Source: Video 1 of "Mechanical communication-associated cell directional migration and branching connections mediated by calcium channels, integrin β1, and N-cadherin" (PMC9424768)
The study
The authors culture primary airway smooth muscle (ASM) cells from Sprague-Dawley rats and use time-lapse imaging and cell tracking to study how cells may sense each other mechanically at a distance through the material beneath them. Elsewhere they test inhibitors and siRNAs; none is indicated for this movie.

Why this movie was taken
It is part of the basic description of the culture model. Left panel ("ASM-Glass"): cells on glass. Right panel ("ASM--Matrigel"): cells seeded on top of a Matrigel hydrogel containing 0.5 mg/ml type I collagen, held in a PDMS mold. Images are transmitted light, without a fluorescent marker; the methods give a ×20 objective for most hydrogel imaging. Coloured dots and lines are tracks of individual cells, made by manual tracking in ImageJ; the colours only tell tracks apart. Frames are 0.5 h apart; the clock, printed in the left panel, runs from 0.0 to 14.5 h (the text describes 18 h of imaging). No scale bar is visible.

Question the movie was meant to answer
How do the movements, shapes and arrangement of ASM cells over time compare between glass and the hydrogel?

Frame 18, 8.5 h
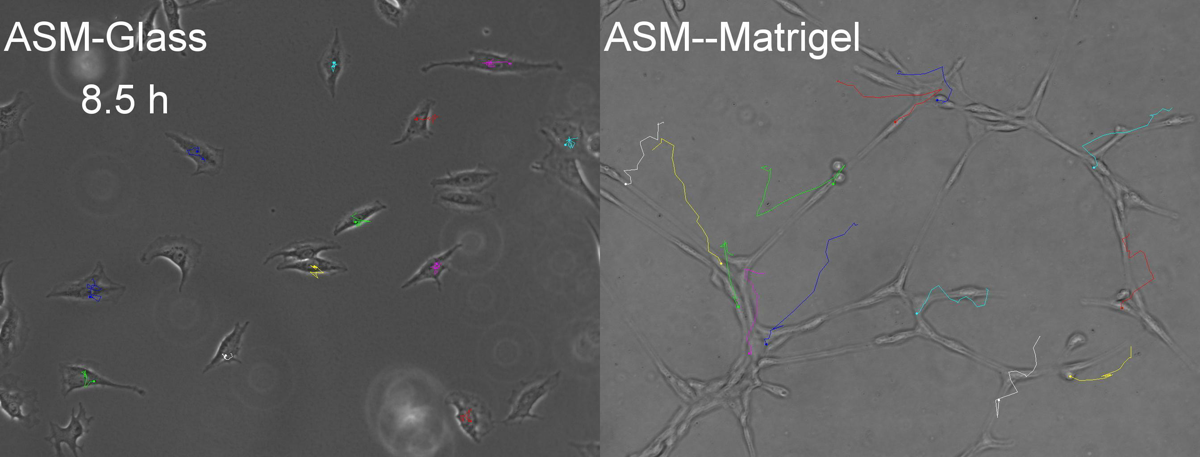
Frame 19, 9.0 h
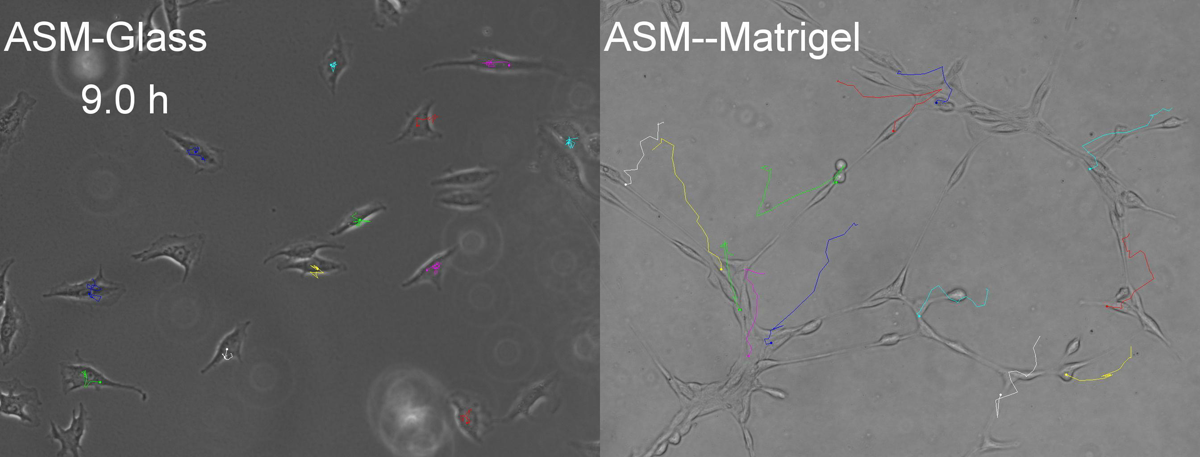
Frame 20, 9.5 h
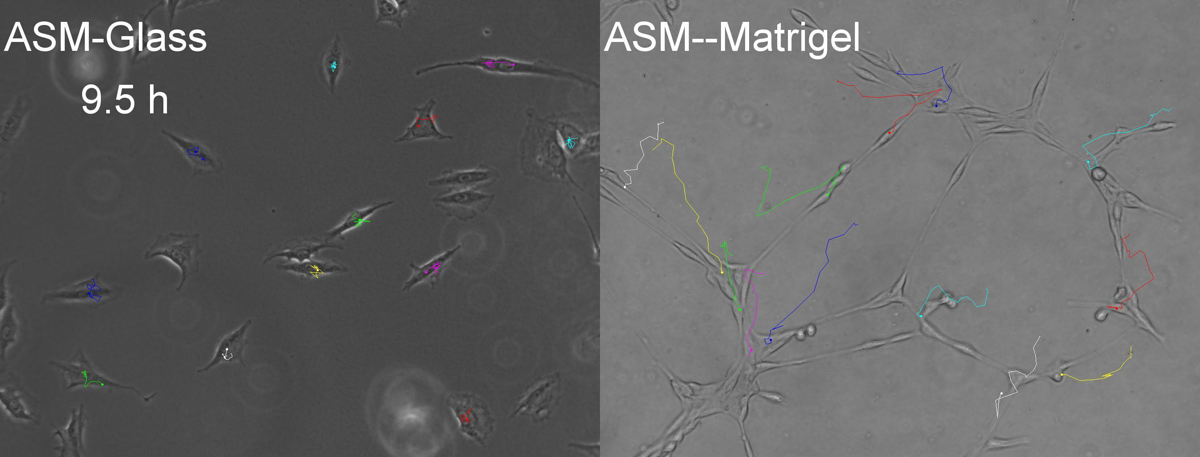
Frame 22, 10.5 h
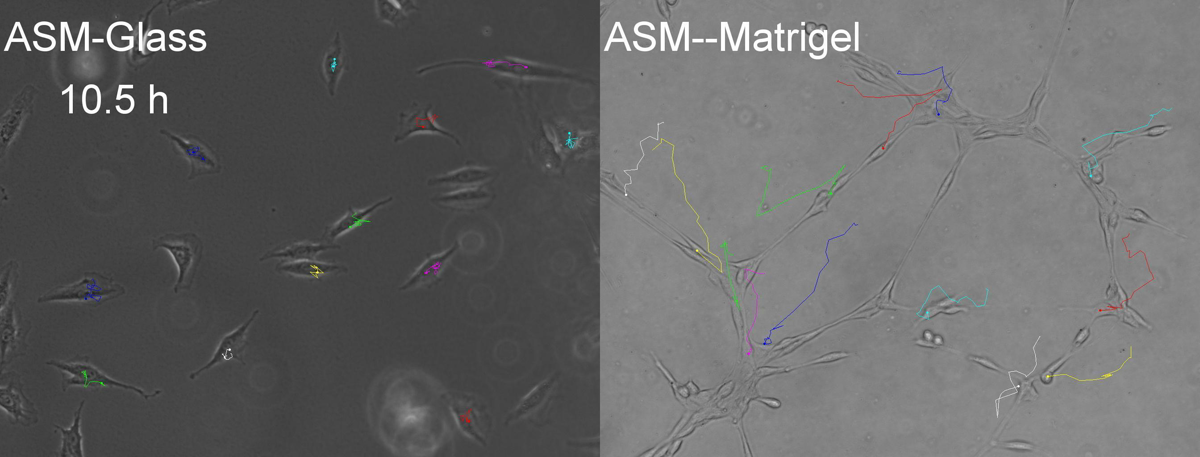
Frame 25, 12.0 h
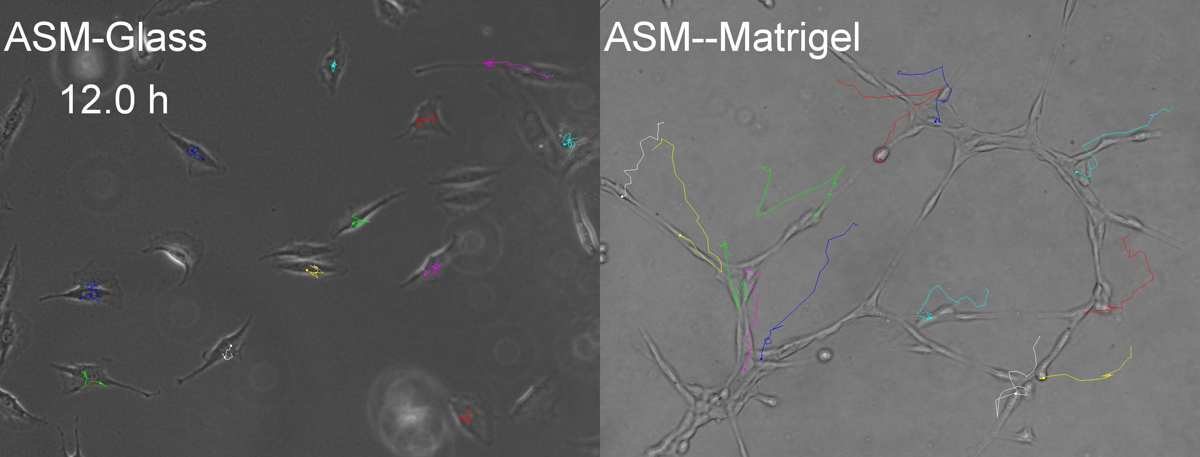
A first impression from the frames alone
A cell in a strand opens its link as it rounds, probably to divide, and the two resulting bodies restore it. Seen: on the left-to-upper strand a cell rounds at 8.0 h, its upper contact opens, two spheres are present at 8.5 h, and they lengthen into the strand at 9.5 h. At the lower junction a cell rounds at 10.0 h, all three strands part, two spheres lie in the gap at 10.5 h, and the gap is bridged by 12.0 h. Known: mitotic cells round and weaken matrix adhesion. Inference: division is both a source of breakage and a source of repair cells. Chromosomes are not visible, and tension could have opened the link before rounding.

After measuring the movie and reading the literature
Dividing cells sometimes leave brief gaps in strands
In networks of airway muscle cells on a soft gel, cells that ball up and become two, as dividing cells do, left a measurable gap beside them in 3 of the 5 cases that could be scored in this movie; two gaps closed within about 1.5 hours and one did not fully close.

Two limits come first. Frames are 30 min apart, so rounding cannot be ordered against link opening, and there is no chromatin marker. And when every measured link beside a rounding cell is counted, only 3 of 9 opened in the interval of rounding.

Airway smooth muscle cells on the gel build a net whose strands are often one cell wide. The first reader proposed that a rounding strand cell, probably dividing, opens its link and that its two products restore it.

The shape sequence is real. In 7 of 8 listed events one sphere precedes a pair of equal spheres, which then become spindles. Division is inferred, but this is its ordinary appearance. Other round bodies on the net never paired.

The gaps are real in 3 of 5 scorable events. In event 1 the upper gap went from 0 px at 7.5 h to 35 px at 8.0 h with one sphere, 7 and 6 px with two spheres, and 0 at 9.5 h; the order holds at three cut-offs. The link had existed for half an hour at most. In event 3, on the same strand, the gap was 20 px with the sphere and 0 when the daughters had elongated. In event 2, at the junction, the left arm opened by 43 px and was still 28 px open at 11.5 h, while the right link was already thin before rounding and widened again after the daughters elongated. Events 5 and 6 gave no measured opening at rounding, although event 6 looks open by eye. Event 4 could not be scored.

Who repairs is mixed. In event 1 much closure preceded daughter spreading, but 17 of 28 px accompany shorter distance between bodies. In event 3 the daughters plausibly did it. In event 2 repair of the left arm was incomplete. 'The two bodies restore it' is therefore too general.

Video3's untreated panel repeats the pattern: 0 px before, 5-18 px through two successive pairings, continuous by eye at frame 28. In Video5, 2 of 2 closely inspected strand cells paired with threads apparently intact. Links also open with no rounding. So division is neither necessary nor sufficient for a gap; whether it raises the chance was not tested.

The source paper does not describe this in the text searched, its four figures or its supplement. Mitotic rounding and respreading along retraction fibres are established (PMC7614879). What is left is a modest new setting for known behaviour. Imaging at 2-5 min with a membrane and chromatin marker would settle the order.

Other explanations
1. Ordinary link turnover or tension opened the link, coincidentally or before rounding. For: only 3 of 9 measured links opened with rounding; links open with no rounding; event 1's link was one frame old; event 2's right link was already thin. Against: 0 to 20-43 px within one interval in 3 events and again in Video3; the upper neighbour in event 1 moved toward the gap, not away. About 25%.
2. Optical gap: retraction fibres persist below visibility. For: threads visible through division in Video5; metric over-calls. Not excluded; about 35% as a contributor.
3. Detachment, death or floating cells. For: some round bodies never pair. Against: tracked cells become two and respread. About 3%.
4. Two cells passing over each other. Against: one body before, two after, at several sites. About 2%.

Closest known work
Nearest opened: PMC7614879. Mitotic cells round, stay tied by retraction fibres, and daughters respread along them into the mother's footprint. Same: round, divide, respread in place. Differs: epithelial MCF10A cells, no strand or gap. Left as new: only the setting, a visible gap beside some dividing cells in a muscle-cell strand on gel.
PMC4610218 (opened): endothelial division in zebrafish sprouts, with rounding, lumen collapse and new junctions; no strand break in the passages read.
PMC7619237 (opened): elongated cells in vivo often divide without rounding, elongated cells in 2D retract and round; about daughter size and fate.
PMC11118126 (opened): later work on the same ASM network; the search words found nothing on dividing cells.
PMC10104879 and PMC9106588 (abstracts only): mitotic cells reduce matrix adhesion.
Eight searches, titles and abstracts only, found no paper stating that division opens links in a Matrigel network; that is weak evidence of absence.

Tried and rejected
Unconstrained paths detoured up to about 600 px round gaps; replaced by a corridor. Upper junction link unusable (cyan track). Left side of event 4 contaminated by a parallel strand. No baseline break rate computed, because thin threads score as gaps. My earlier stronger reading, that a neighbour leads repair in general, was dropped after counting 1 of 3. Video4 control panels were too dense to score.

